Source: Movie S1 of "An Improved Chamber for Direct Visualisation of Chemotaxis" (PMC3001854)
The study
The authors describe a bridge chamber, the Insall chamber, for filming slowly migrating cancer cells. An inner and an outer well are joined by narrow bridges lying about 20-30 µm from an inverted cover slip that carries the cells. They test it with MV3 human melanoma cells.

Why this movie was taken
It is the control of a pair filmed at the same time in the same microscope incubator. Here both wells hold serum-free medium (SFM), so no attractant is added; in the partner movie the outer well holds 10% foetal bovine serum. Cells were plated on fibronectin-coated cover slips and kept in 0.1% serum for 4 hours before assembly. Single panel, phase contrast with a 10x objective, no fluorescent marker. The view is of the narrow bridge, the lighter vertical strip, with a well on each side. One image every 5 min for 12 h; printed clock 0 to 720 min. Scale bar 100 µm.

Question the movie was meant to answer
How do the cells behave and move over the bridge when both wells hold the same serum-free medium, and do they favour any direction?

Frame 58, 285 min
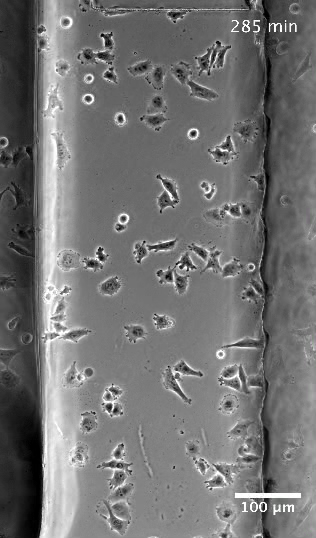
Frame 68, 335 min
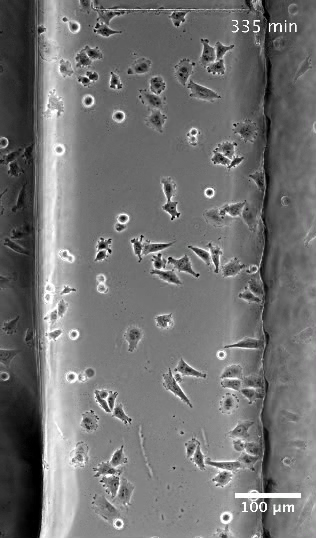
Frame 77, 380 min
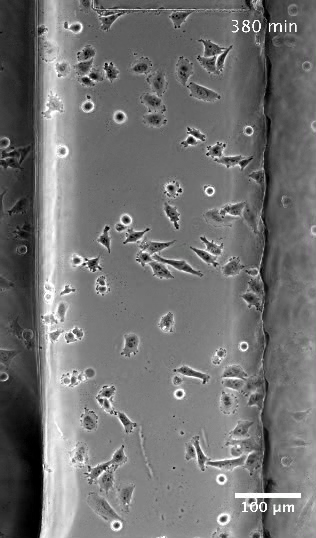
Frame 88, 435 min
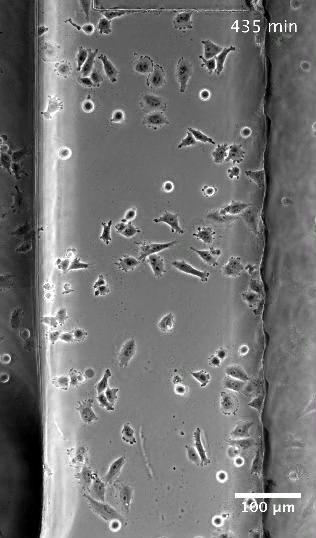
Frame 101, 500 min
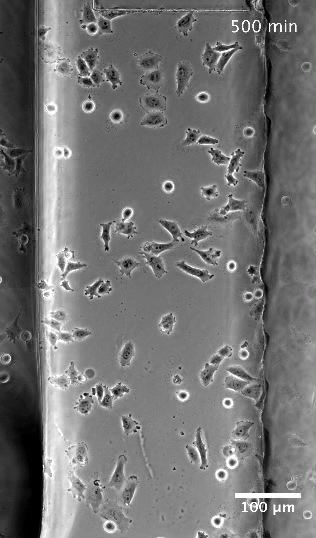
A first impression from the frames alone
Rounded, undivided cells accumulate in serum-free medium on both sides of the bridge. Seen in frames: phase-bright spheres are few early on, increase after about 265 min and remain numerous at 720 min. Some divide and re-spread, but many stay single and nearly stationary for hours. The earlier notes count about 15-18 at the end, against about 2-6 in the serum partner filmed alongside. Known: cells round at mitotic entry and normally re-spread after division. Inference: serum may be needed for timely mitotic exit or re-adhesion, as well as for steering. Weak attachment or dying cells could also explain it. One movie per condition cannot settle this.

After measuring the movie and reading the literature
Melanoma cells stay rounded for hours, serum or not
In this one serum-free control chamber, 15 of 27 melanoma cells that rounded up stayed round for over two and a half hours, against 6 of 24 on the serum-gradient bridge, yet cells in the partner's serum-filled well also stayed round for hours, so lack of serum alone does not explain it.

The accumulation is real in this chamber; its cause is untested. No DNA marker, viability dye, replicate chamber or changed light dose exists, and no test in these two movies can replace them.

Seen: the frames are stable. Tracked spheres on the serum-free bridge go from 4 to 24, 15 of them in tracks of at least two hours. Followed backwards, nearly all were spread cells that rounded where they stood, so material drifting in is not the main source. Of 36 rounded cells, 16 divided or re-spread; in the serum-gradient partner 22 of 30 did. Of those with long enough follow-up, 15 of 27 against 6 of 24 stayed round over 150 minutes (log-rank on all events p=0.007). Before frame 55 the two movies do not differ (p=0.60); the gap opens later (p=0.036). Similar numbers of cells rounded, 36 and 30, which suggests slower exit rather than more entry, but all cells on each bridge were not counted.

Persistent cells match the ones that later divide in halo size and contrast and keep that contrast at five hours, with a dip in between. One cell round from the first frame split after about 265 minutes. I infer a mitosis-like state with delayed exit; slow death in some cells remains possible.

Does serum explain it? The first reader compared the bridges and undercounted the partner, which ends with 10-14 spheres. The partner's right well holds 10% serum. There, by eye on sampled frames, about 8 of 10 cells that rounded by frame 113 stayed round for at least about 150 minutes, a few for about seven hours. These cells were not tracked frame by frame, because automatic detection failed there. Within the partner bridge the low- and high-serum halves do not differ significantly (6/10 vs 16/20 resolved, p=0.30), although the direction is the one serum would give. So serum does not prevent persistent rounding here; a partial effect is open.

A stress shared by both chambers and growing with filming fits the serum well. Against it stand the clear difference between bridges and weak evidence for worsening with time (p=0.042 on 6 early serum-free cells; p=0.20 in the partner). With one chamber each and unblinded scoring, a chance chamber difference is possible.

The source paper reports migration only. Light-prolonged mitosis is known in RPE1 cells, and the same group calls other melanoma lines healthy without serum. What remains is an unreported caution for long MV3 chamber movies, not a demonstrated role of serum.

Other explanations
1. Serum is needed for timely exit (first reader), about 20% as main cause. For: 15 of 27 vs 6 of 24, p=0.007. Against: about 8 of 10 rounded cells in the serum well also persist; low- and high-serum halves of the partner bridge do not differ significantly (6/10 vs 16/20 resolved, p=0.30; small, and in the direction serum would predict); some late SFM cells divide within 90 min (frames 116-133).
2. Chance difference between two chambers, about 15% for the bridge difference. Cannot be tested with one chamber each.
3. Dead or dying cells, about 10-15%. For: no dye; many cells grow a lobe after 1-2 h. Against: smooth, anchored, halo contrast not lost by 5 h (n=8); one SFM bridge cell already round at frame 1 splits after about 265 min.
4. Failed re-adhesion after division, about 5%. Against: persistent spheres are single cells with no visible split; most daughters re-spread.
5. Cells settling or drifting in, under 5%. Against: nearly all arise in place from spread cells; chambers were imaged cover slip down.
6. Focus or display artefact, under 2%.

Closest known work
Nearest opened: PMC10620154 (passages read). Same: rounded mitotic phase lengthened during 12 h live imaging. Differs: strong blue fluorescence light, RPE1 cells, chromosome marker, delay. What is left as new here: hours-long rounding of unlabelled MV3 cells in a bridge chamber under phase contrast, with cause unknown; light was not tested, so this is a resemblance and not a demonstration.
Also opened in part: PMC4196730, same group: other melanoma lines (WM1158, WM239A) are called healthy and motile in serum-free medium; no round-phase timing in the passages read. It leans against a general serum-free block but concerns other lines.
Not opened, abstracts only: PMC11432084 (DMEM makes reactive oxygen under light); PMC9520339 and PMC12832742 (fate after drug-induced mitotic arrest).
The other searches showed no paper on serum withdrawal causing this in MV3 cells; absence from these searches is not proof.

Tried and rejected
Automatic ring detection in the wells failed: static background texture gave 'tracks' over all 145 frames, so well counts are by eye on sampled, background-subtracted frames and have no error estimate. Checks returned no output. A loose ring threshold caught spread cells and the bright left edge and was replaced. Left-right comparison in the partner: not significant (p=0.30). Early comparison between movies: no difference (p=0.60). Early-late in the partner: not significant (p=0.20). Falling from an inverted cover slip: excluded by Methods.

